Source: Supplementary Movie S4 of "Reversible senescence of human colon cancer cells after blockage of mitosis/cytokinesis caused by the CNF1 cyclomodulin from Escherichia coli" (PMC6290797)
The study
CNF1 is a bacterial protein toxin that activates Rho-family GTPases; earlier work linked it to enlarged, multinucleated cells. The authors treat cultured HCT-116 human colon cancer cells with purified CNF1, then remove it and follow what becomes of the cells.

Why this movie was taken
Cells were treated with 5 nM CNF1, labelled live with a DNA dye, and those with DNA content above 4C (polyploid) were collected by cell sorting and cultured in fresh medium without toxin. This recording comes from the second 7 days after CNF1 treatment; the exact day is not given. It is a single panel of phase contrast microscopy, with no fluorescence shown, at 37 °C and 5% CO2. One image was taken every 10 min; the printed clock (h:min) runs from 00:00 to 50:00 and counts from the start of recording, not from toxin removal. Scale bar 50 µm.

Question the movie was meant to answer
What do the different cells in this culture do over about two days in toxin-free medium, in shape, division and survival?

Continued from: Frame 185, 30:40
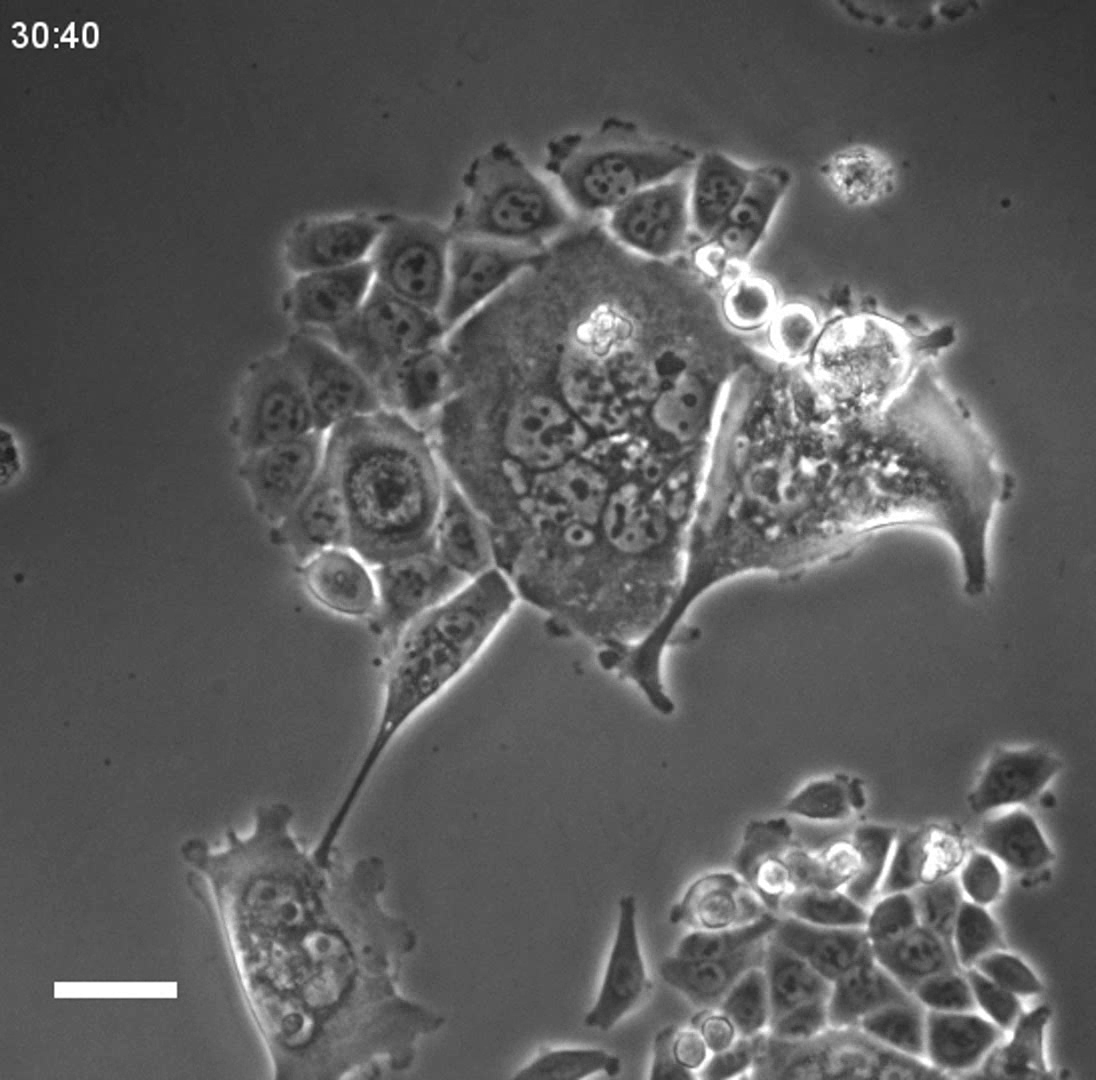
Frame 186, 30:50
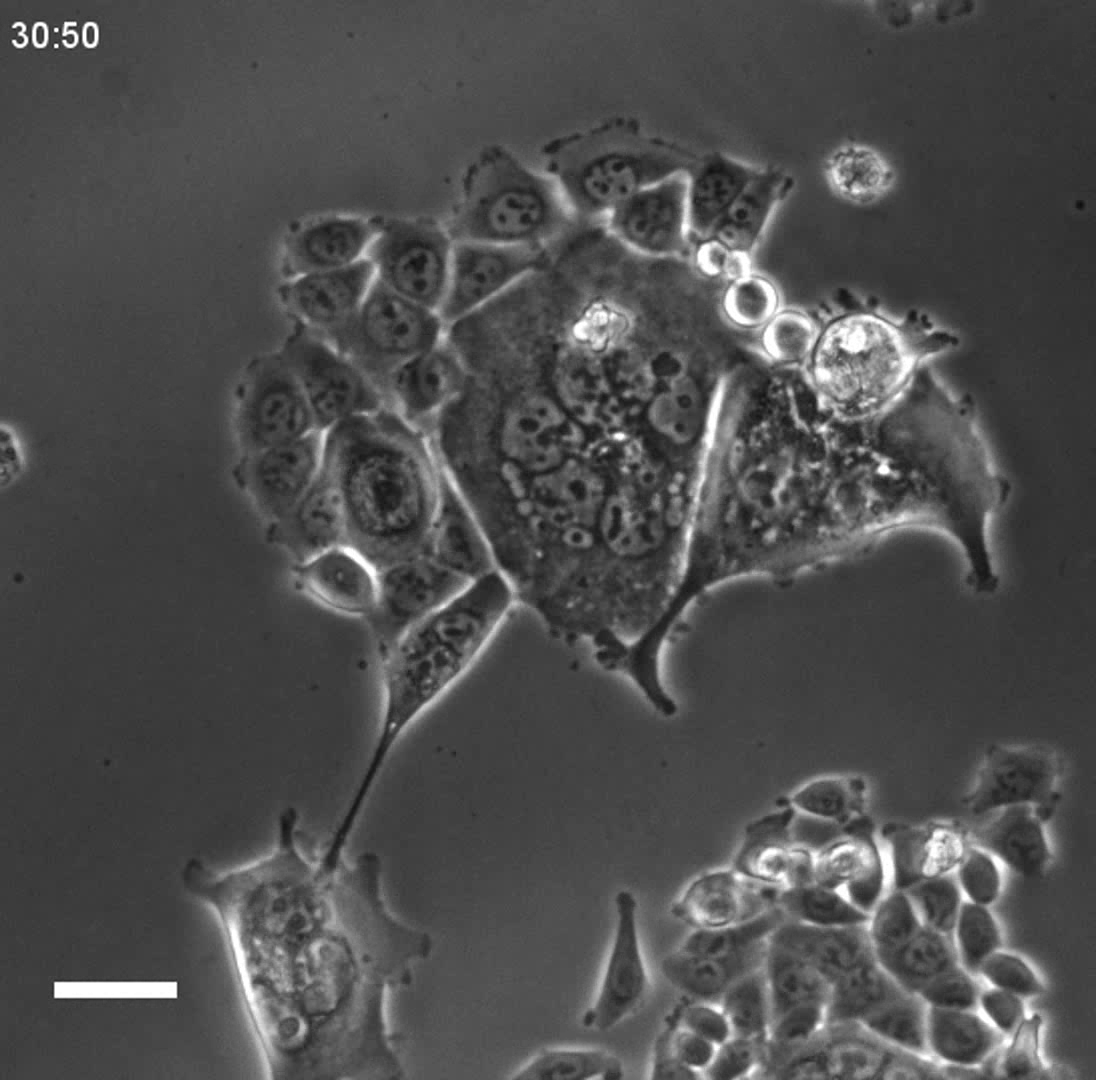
The large cells are redistributing tension over these 10 minutes, and none divides. The upper large cell pulls into a cleaner sphere: its lower border, previously blurred into the granular multinucleate cell, is now a distinct edge, and dark adhesive remnants ring its free side. Cortical actomyosin is probably rounding it while adhesions let go, although a small focus change may sharpen the border. Its coarse, lumpy interior shows no furrow, so arrest and stress both remain possible.

The granular cell holds its concave edge and both tails, with small ruffles along the arc, so its collapse has paused with contraction balanced by the remaining adhesions. The isolated giant withdraws its broad side protrusions into a more concave margin, again a switch from protrusion toward contraction.

The two small cells between the giants stay round and uncleaved, so their fates are open. In the second island, the latest round pair has become two darker, flatter cells, supporting division. The five-nucleus giant remains in apparent interphase.

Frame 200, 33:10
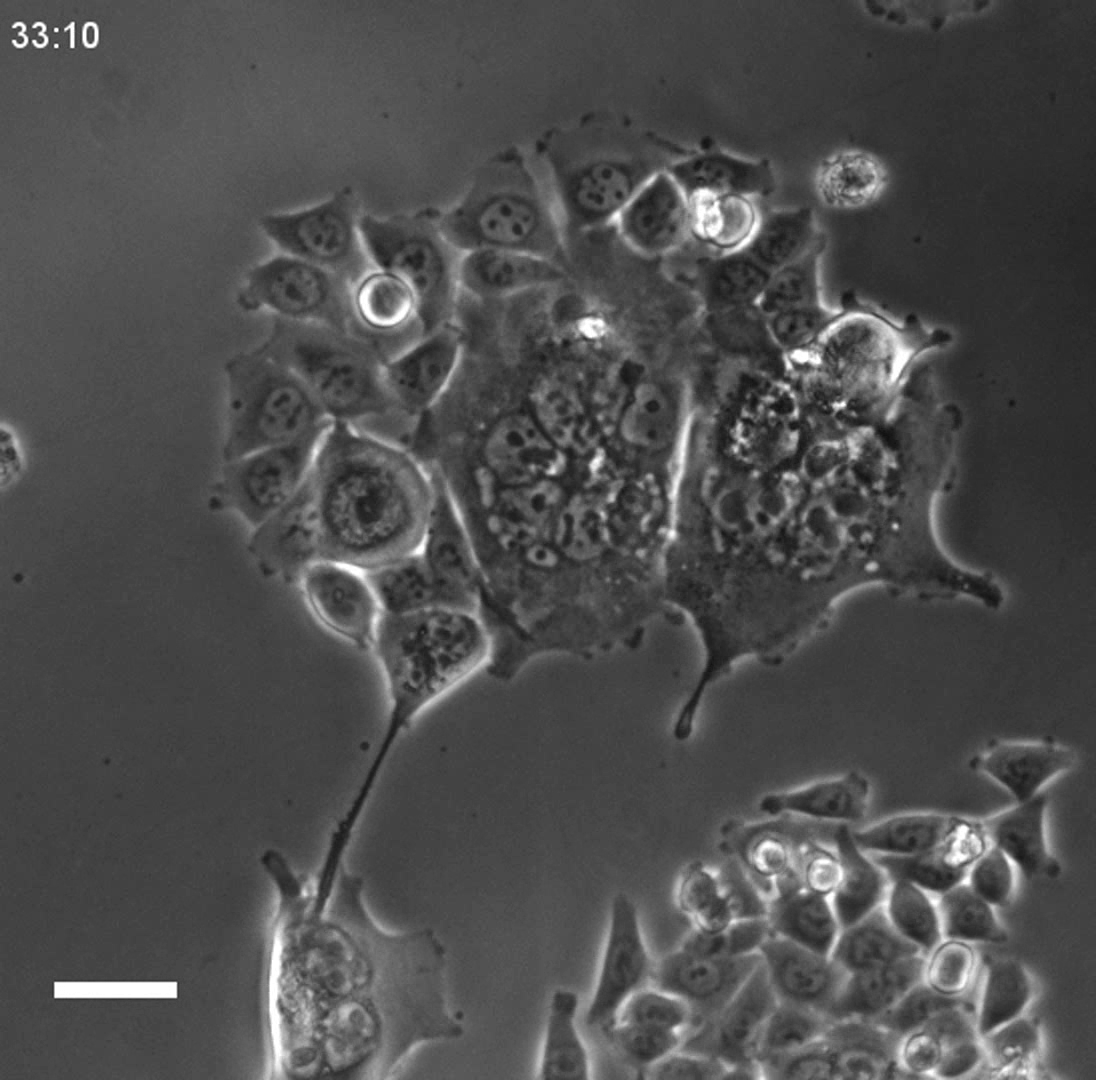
The two small cells between the giants were in mitosis after all: one cleaves by 31:10 and the other by 31:40. By 33:10 their four daughters lie flat with visible nuclei, so my alternative of adhesions broken by tension can be dropped. The bright doublet beside them never flattens; from about 32:10 it looks like one peanut-shaped outline wedged among neighbours, so its cleavage failed, or the cell is dying.

The granular multinucleate cell switches back to protrusion. Small ruffles advance along its arc from 31:10, and by 33:10 a lamella fills most of the gap between its tails, thinning one of them. Again there are no daughters; its many round outlines could be nuclear lobes or vacuoles.

The upper large cell becomes smoother and less refractile from about 32:00 where the granular cell spreads against it, but it keeps a round outline and has no furrow, so this is not clear respreading.

The remnant on the five-nucleus giant shrinks to roughly half its width beside a new dark, round body. That favours digestion after engulfment, although fragment loss is possible. The giant keeps its main nuclei, now ringed by about ten small nucleus-like bodies, while a small cell on its opposite flank rounds by 33:10, probably for mitosis.

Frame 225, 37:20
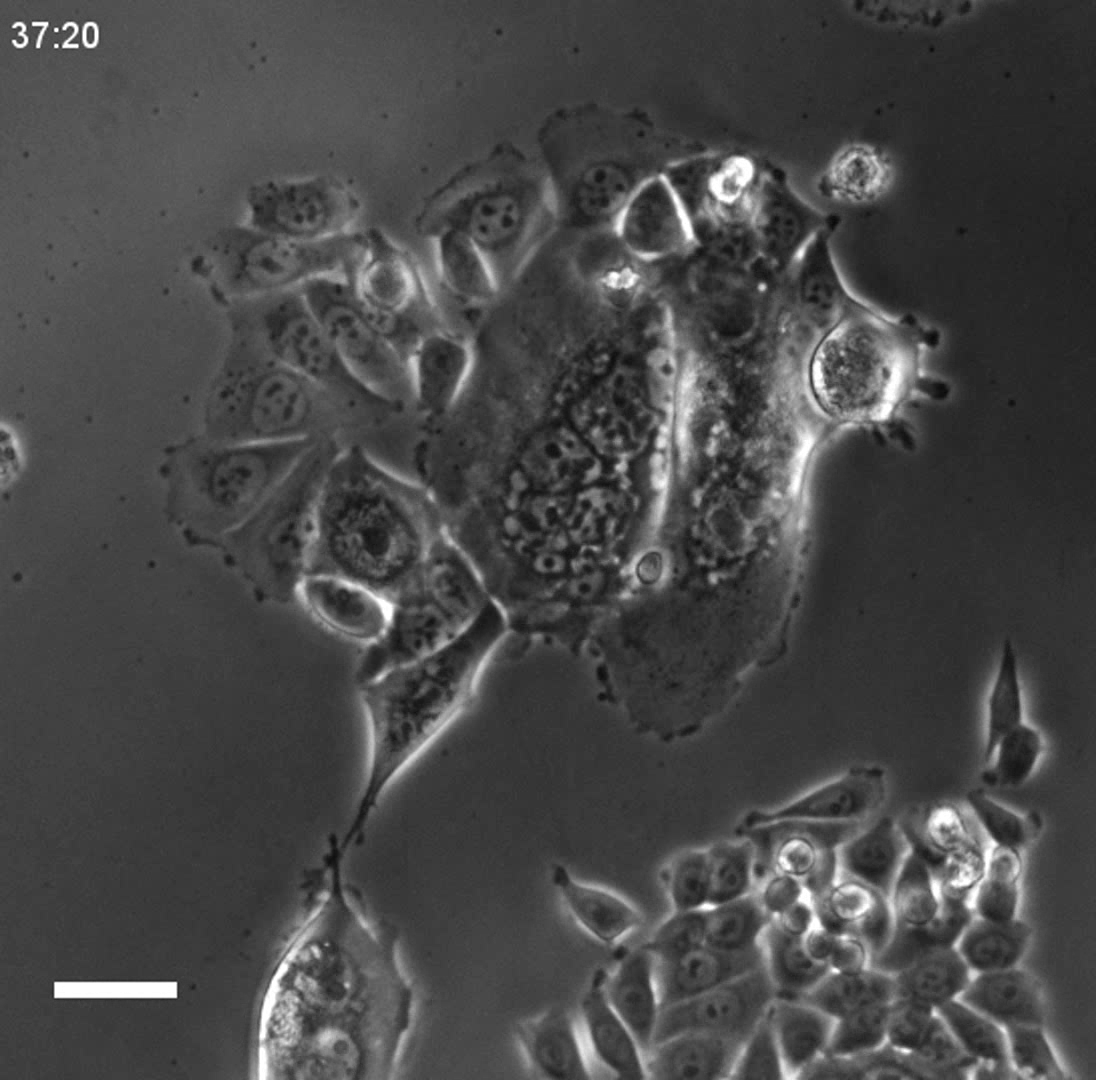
The granular multinucleate cell runs through another contraction and respreading cycle, now faster and still without daughters. Between 33:50 and 34:30 it collapses into a narrow column and loses its outer tail, as expected when actomyosin tension breaks adhesions on one side. The surviving tail then becomes the base for regrowth: a lamella widens from it after 35:20 and is a broad fan by 37:20. Repetition favours a cortical cycle over mitosis. A round body about 12 µm wide stays pinched between the two giants from 34:50, perhaps a shed bleb or fluid pocket.

As the granular cell pulls away, the upper large cell again shows a sharp, round border by 34:30 and stays a furrowless sphere over dark adhesive feet. The isolated giant tapers toward the elongated multinucleate cell's tail, probably because their contact bears tension.

The five-nucleus giant stays in interphase, but its nuclei crowd toward the granular cell. Its remnant persists in lobed form, weakening the case for rapid digestion.

The suspected mitosis on the giant's opposite flank appears cleaved by 33:50. Beside the second island, another cell is round at 34:30, paired by 35:20 and respread as two.

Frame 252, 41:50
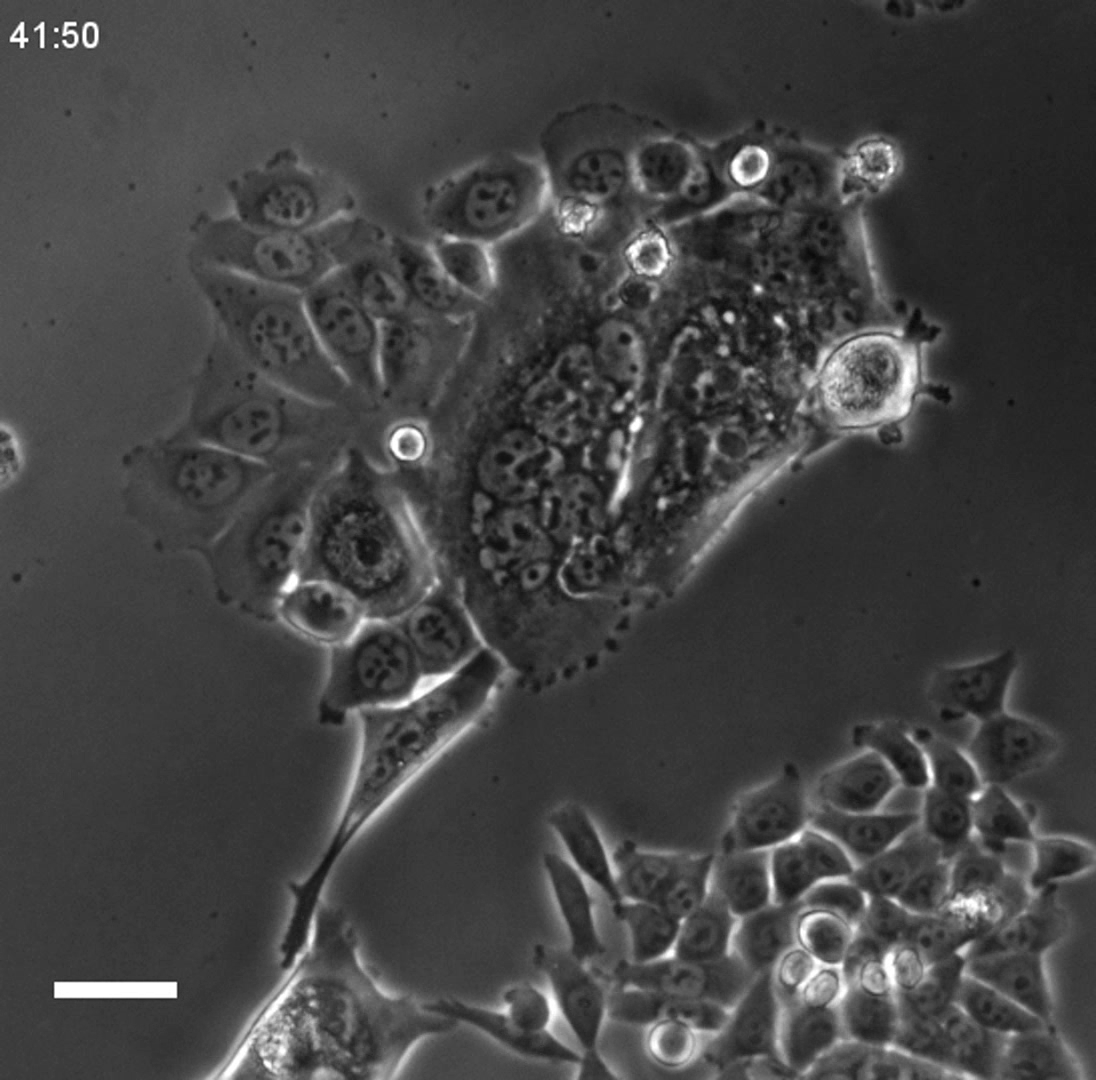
The granular multinucleate cell contracts again, again without dividing. Its fan holds at 38:00, narrows by 38:50 and is mostly gone by 39:40, leaving a straight, tensed edge that persists to 41:50. The five-nucleus giant soon pushes a ruffled lamella into the vacated ground, so the neighbours trade territory as contraction and protrusion alternate. A bright droplet forms in the granular cell by 38:50, rounds up and disappears by 41:50, resembling the earlier droplet episode and suggesting transient vacuole or lipid fusion.

One of the giant's original nuclei, an oval one with a nucleolus, now stands apart from the cluster at the granular cell's border. At the giant's lower edge a dark, bright-edged body with nucleolus-like spots becomes clear by 41:10; it looks like a small cell lying over, under or inside the giant. The upper large cell has stayed a furrowless sphere for over seven hours, so prolonged arrest or stress remains open.

Two spindle cells by the second island round by 38:00 and pair by 38:50; the upper pair respreads by 39:40, confirming division. On the giant's upper edge, a small cell rounds at 41:00 and shrinks into a rough, refractile body, probably dying. Another, on its opposite flank, has just rounded, fate open.

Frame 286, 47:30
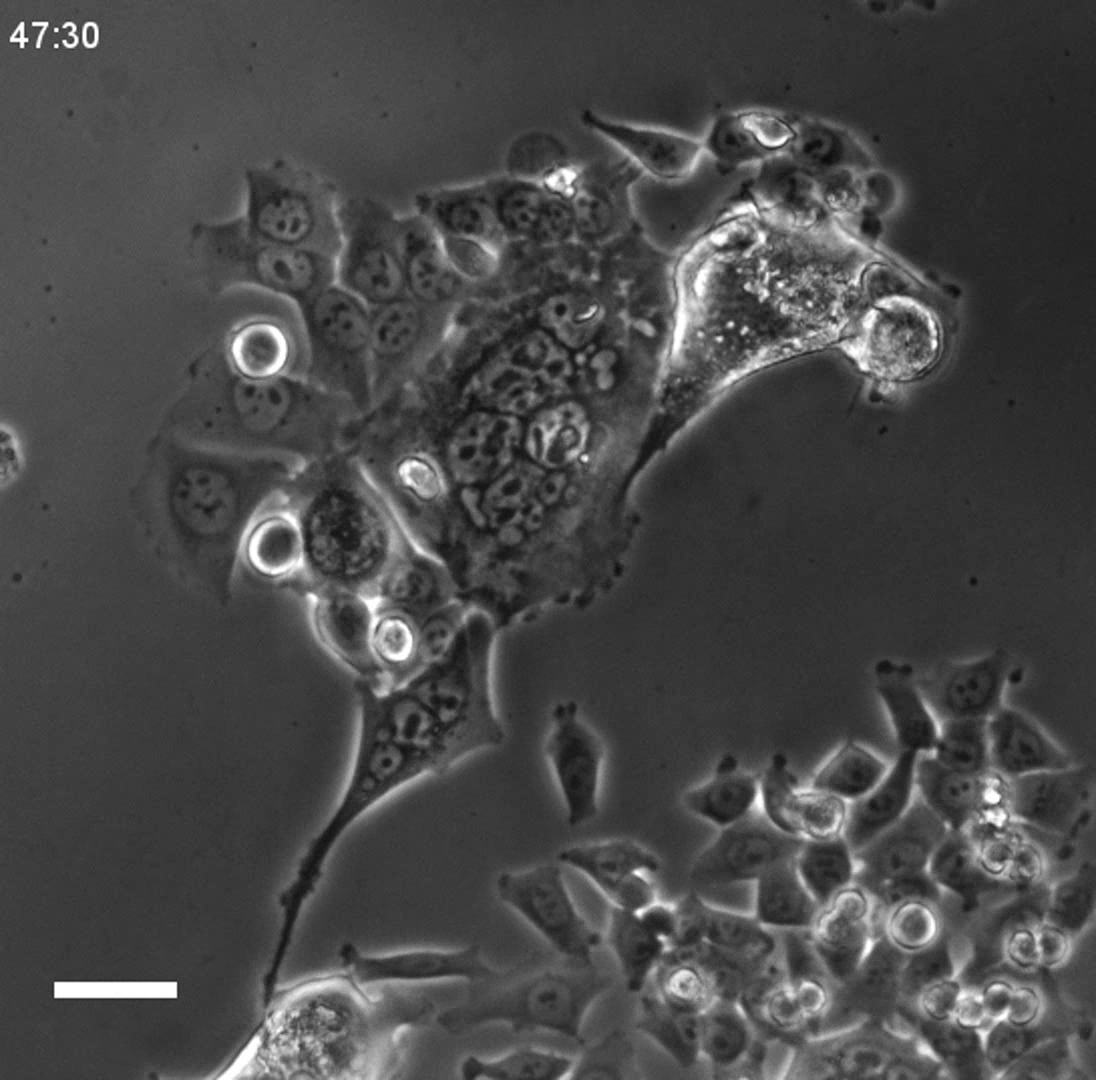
The granular multinucleate cell contracts once more without dividing, this time faster and further. Its free edge is a tensed arc by 44:40 but it is still spread at 47:20; by 47:30 it has collapsed into a thick, bright mass on one narrow tail, as if actomyosin tension broke its remaining adhesions. Death or late mitotic entry is not excluded.

The five-nucleus giant stays in interphase. The spotted body at its lower edge rounds and brightens at 42:30, crumples by 43:40 and vanishes from there by 46:30, when a vesicle-like body lies over a nucleus. A small cell dying on or within the giant could explain this, though the link is a guess. The small round cell on its opposite flank never cleaves and is probably dying.

Below the mononucleate cell, one small cell cleaves at 43:20, but its halves share one outline by 44:10 and it probably persists as one round body, a second failed cytokinesis; its neighbour cleaves at 45:20 and flattens as two. Cells rounded on the giant's upper edge at 44:40 include pairs by 45:40, and several rounded at the second island at 46:30 are succeeded by pairs at 47:30. The upper large cell remains a furrowless sphere after thirteen hours, making stress or failing arrest likelier than ordinary mitosis.

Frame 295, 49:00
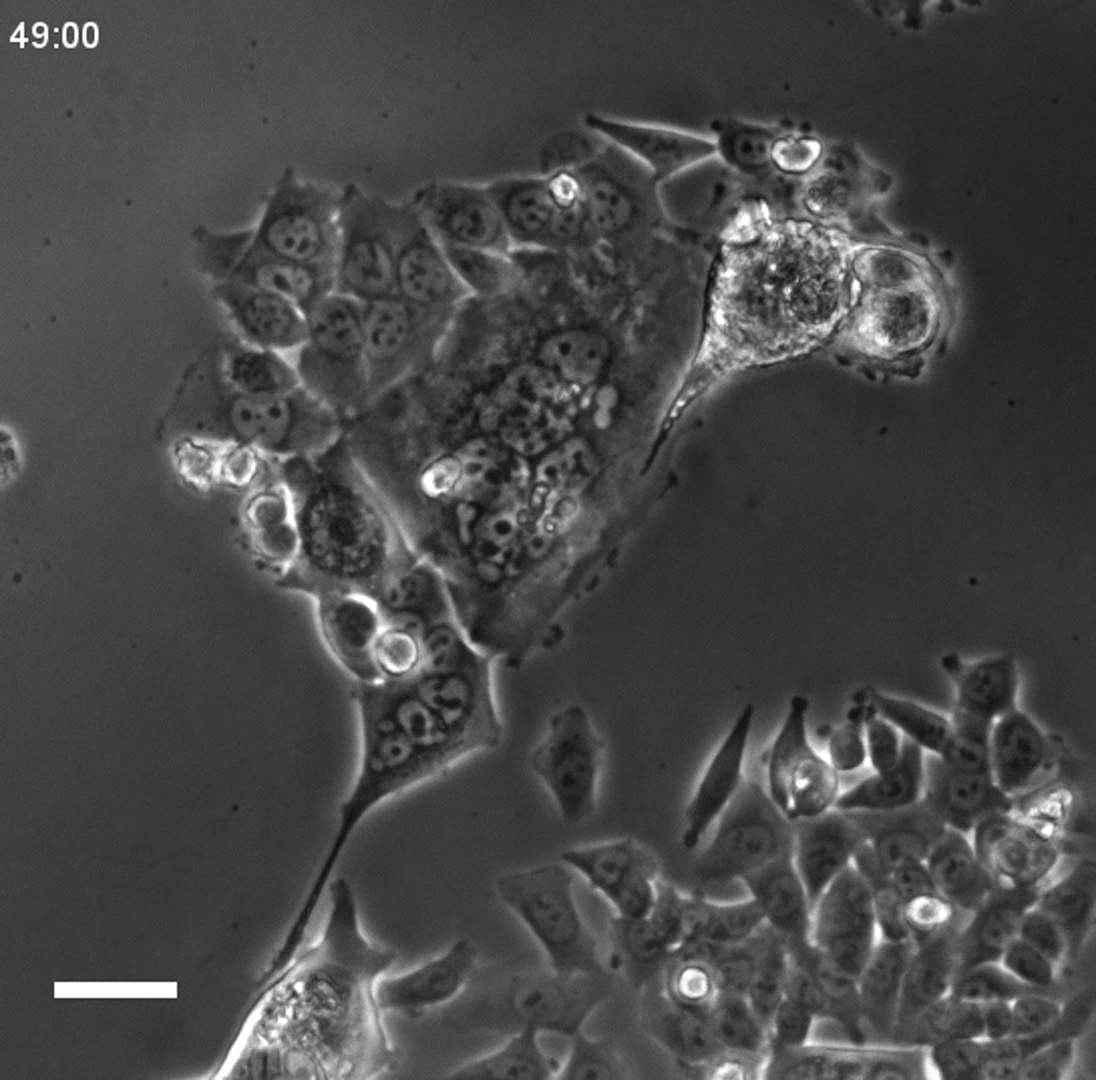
The small cells complete another burst of divisions while the granular multinucleate cell stays contracted. The broad, flat, mononucleate cell at the cluster's outer edge is still spread at 48:00, round by 48:20 and two ragged bodies at 49:00, probably daughters blebbing late in cleavage, though death is not excluded. The round cell above it is paired by 48:00 and respread as two by 49:00; another beside the mononucleate neighbour pairs by 48:30. In the second island most earlier pairs flatten into close-packed cells, confirming division, but a few shrunken refractile bodies persist.

The granular cell compacts further, with a wrinkled surface and a beaded, thinning tail, and the five-nucleus giant spreads into ground it gives up. This looks like sustained actomyosin contraction, although stress is possible. The upper large sphere dims and spreads slightly over a ruffled rim; the second outline beside it was already present at 47:30, so this is not clear cleavage.

In the giant, the vesicle-like body over a nucleus becomes several small vesicles, perhaps breakdown after engulfment.

